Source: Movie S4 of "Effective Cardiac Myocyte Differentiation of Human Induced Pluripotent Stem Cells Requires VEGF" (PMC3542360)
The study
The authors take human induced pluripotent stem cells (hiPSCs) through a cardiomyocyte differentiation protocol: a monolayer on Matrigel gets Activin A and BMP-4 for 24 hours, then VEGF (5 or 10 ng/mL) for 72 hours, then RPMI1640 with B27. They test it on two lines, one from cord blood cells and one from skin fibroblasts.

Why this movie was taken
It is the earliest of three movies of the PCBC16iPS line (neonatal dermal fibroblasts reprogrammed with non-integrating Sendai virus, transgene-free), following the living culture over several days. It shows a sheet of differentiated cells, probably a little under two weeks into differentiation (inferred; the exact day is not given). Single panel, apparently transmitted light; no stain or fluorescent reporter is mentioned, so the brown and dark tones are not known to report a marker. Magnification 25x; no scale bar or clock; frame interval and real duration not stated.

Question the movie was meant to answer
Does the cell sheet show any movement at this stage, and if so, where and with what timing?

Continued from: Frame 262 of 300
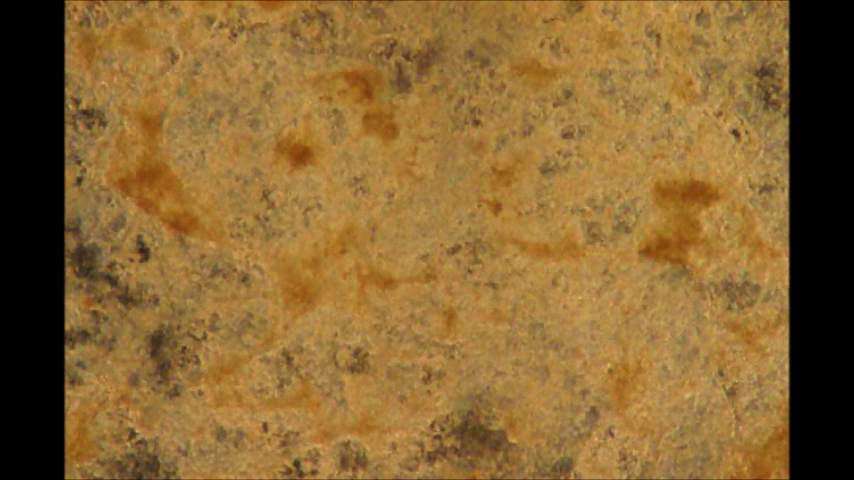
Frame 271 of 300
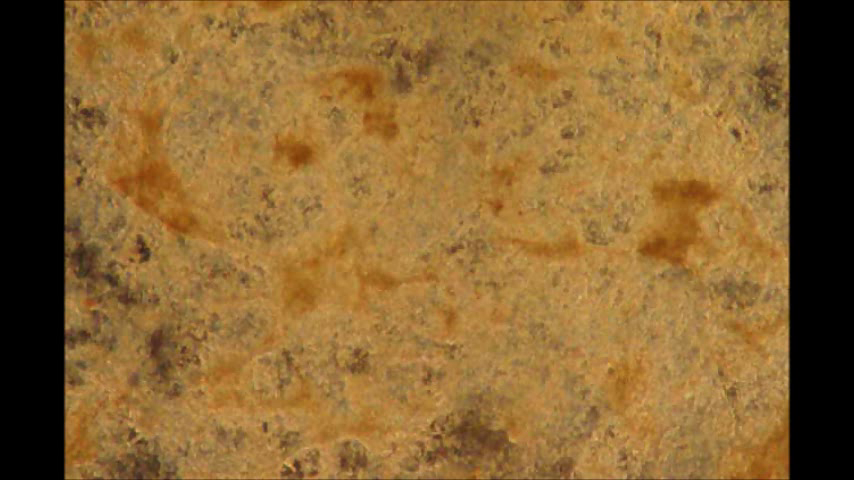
The sixth wave runs through the strand to the paired patch, and the tissue between them visibly shortens. The strand contracts at the start and the tissue around the granular cluster about five frames later. The patch's lower corner is drawn toward both: its distance to the strand falls by about 2% and to the cluster by about 3%. In the last two frames the corner jerks toward the upper band and the lower half begins to fill, about 45 frames after the previous filling.

The fine link from strand to corner, probably a drawn-out cell process or a tensioned fold, becomes clearer as it comes under this pull. The patch moves more than it shortens, so much of the force probably comes from contractile cells in the thinner tissue beside it. The broad patch, which contracted at the same time as the strand, is still short.

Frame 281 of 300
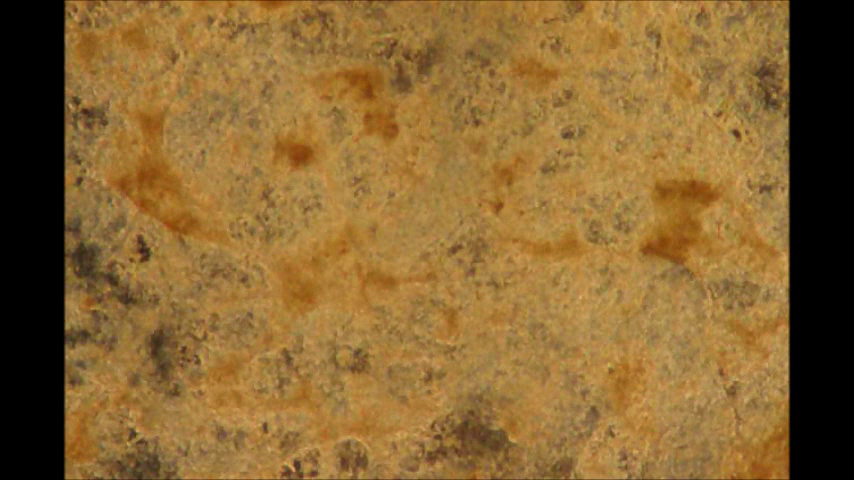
The paired patch stays full, held by tissue that has just contracted, while the sixth wave moves on past it. Its lower corner was pulled in at the end of the last interval and creeps a further 1% toward the upper band, so no separate burst of thickening is expected here. The tissue above the patch shortens early and the tissue around the granular cluster below it follows, which also crisps the patch's outline and the fine border beneath it.

Behind the wave, the tissue at the broad patch's upper arm and the thin strand relax toward the end. Each of these events falls within a frame or two of the time set by earlier beats. The pacemaker therefore remains steady, with the far edge next in line to contract.

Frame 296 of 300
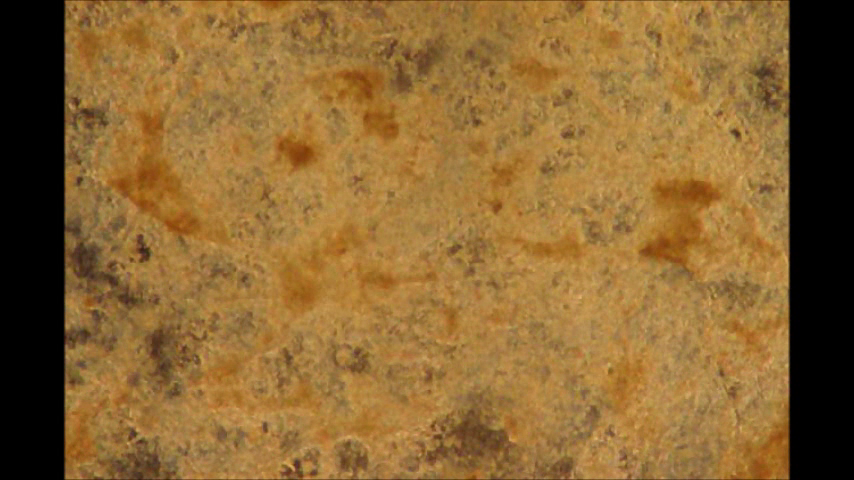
The sixth wave leaves the sheet and a seventh begins. The far edge shortens first, then the tissue around the granular cluster relaxes, and late in the interval the paired patch's lower corner slides away from the upper band, widening the gap by about 3% and slimming the lower half. This release comes about 45 frames after the last one. At almost the same time the tissue around the small compact patch contracts again, so its altered look is the start of the next beat.

Every active region has now repeated its cycle at a spacing of 44 to 47 frames, or about 1.5 seconds if playback is near 30 frames per second (a guess). The same order each time, with neighbours tugged and returned, shows rhythmic beating and supports electrical coupling across the active part of the sheet. Passive areas with dark clusters still do not join in.

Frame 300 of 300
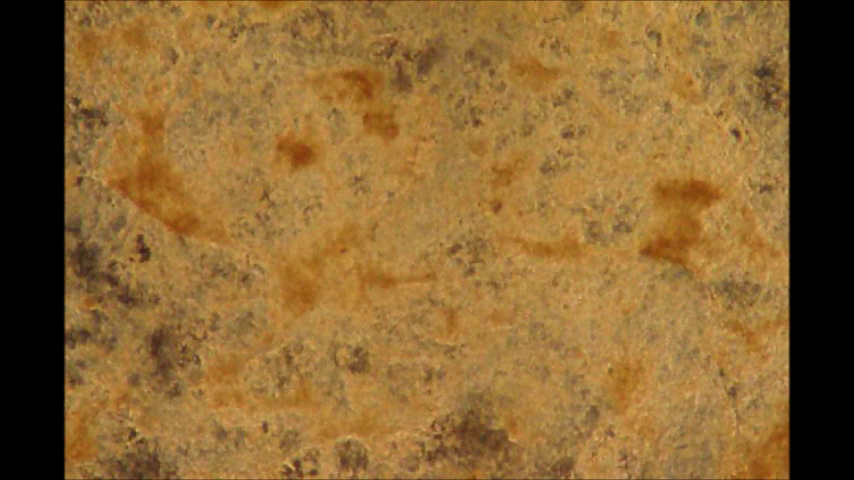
The seventh wave enters the central tissue as the movie ends. The base shortens in these last frames, and the ring-like dark cluster is drawn slightly toward it, by under 1% of their distance. The paired patch remains thin, as it does at this point in every beat, because the wave has not yet reached its neighbours.

Over the whole movie the sheet beats regularly, about once every 45 frames, but never all at once. Shortening starts around the small compact patch and spreads through the central tissue, outward to the broad patch on one side and through the strand and paired patch to the far edge on the other, taking most of a cycle. Fixed delays suggest one excitation relayed slowly through gap junctions, though only movement is seen. About a quarter of the field stays still, which probably marks tissue without working cardiomyocytes or too firmly anchored to follow.

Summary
The culture is a confluent sheet of iPSC progeny steered through mesoderm toward cardiac fate, and much of it beats. Contractile regions shorten within a few frames, hold, and lengthen more slowly, as calcium-activated myosin followed by calcium removal would produce. Each region repeats this every 45 to 46 frames, about 1.5 seconds or 40 beats per minute if playback is near 30 frames per second (a guess). Movements are small, changing tissue lengths or local areas by about 1–4%.

The regions contract in sequence. Shortening starts around the small compact patch (about frames 19, 64, 110, 156, 202, 247 and 292) and passes to the central tissue about 5–10 frames later. It reaches the upper arm of the broad patch and the thin strand after about 15 frames, the paired patch after 24, and the far edge after 37. The paired patch looks full while its contractile neighbours pull its two bands together and thin when they let go. About a quarter of the field, including several areas with dark granular clusters, stays still.

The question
Yes, the sheet moves: roughly two thirds of it is displaced rhythmically, with a steady period and a fixed order. Six waves cross the field after frame 18 and a seventh starts. The clearest crossings fall within frames 22–43 and 118–146; the paired patch is pulled at about 43, 89, 134, 180, 225 and 270 and released about 20 frames later. A shared period with constant local delays supports electrical coupling, although the movie reports force, not voltage, and in other hiPSC-cardiomyocyte sheets contraction order need not match excitation order (PMC7511828). Compression does not explain it: passive areas hold still, fixed redraws of the video come every 90 frames, and the movements come at different times in different places.

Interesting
1. The wave takes about 37 of 45 frames to cross. In one human stem-cell-derived cardiomyocyte monolayer, excitation travelled at about 35 mm per second at day 18 and faster later (PMC5339708); at that speed a few millimetres would take about 0.1 second. Slow spread is clear in frames; weak coupling or non-muscle cells between islands is a guess, and a re-entrant circuit outside the field is possible. Optical mapping with connexin 43 staining would distinguish these.

2. The dense patches are not the strongest contractors. The paired patch changes its own area by about 1%, against about 3–4% in tissue beside it, and the broad patch's corner and tail are carried along together. The patches are probably at least partly towed. Troponin T and vimentin staining after recording would show where the cardiomyocytes lie.

3. The same line beats faster in later movies: about every 17 frames on day 6 and 15–16 on day 11, against 45 here, if playback and temperature match. Maturing pacemaking or better coupling could explain this. Timed recordings of one marked field, with calcium imaging, would test it.

4. Still islands contain dark granular clusters, probably dying cells or debris, but pigmented or mineralised cells are possible. Live/dead dyes, caspase-3, melanin and calcium-deposit stains would identify them.

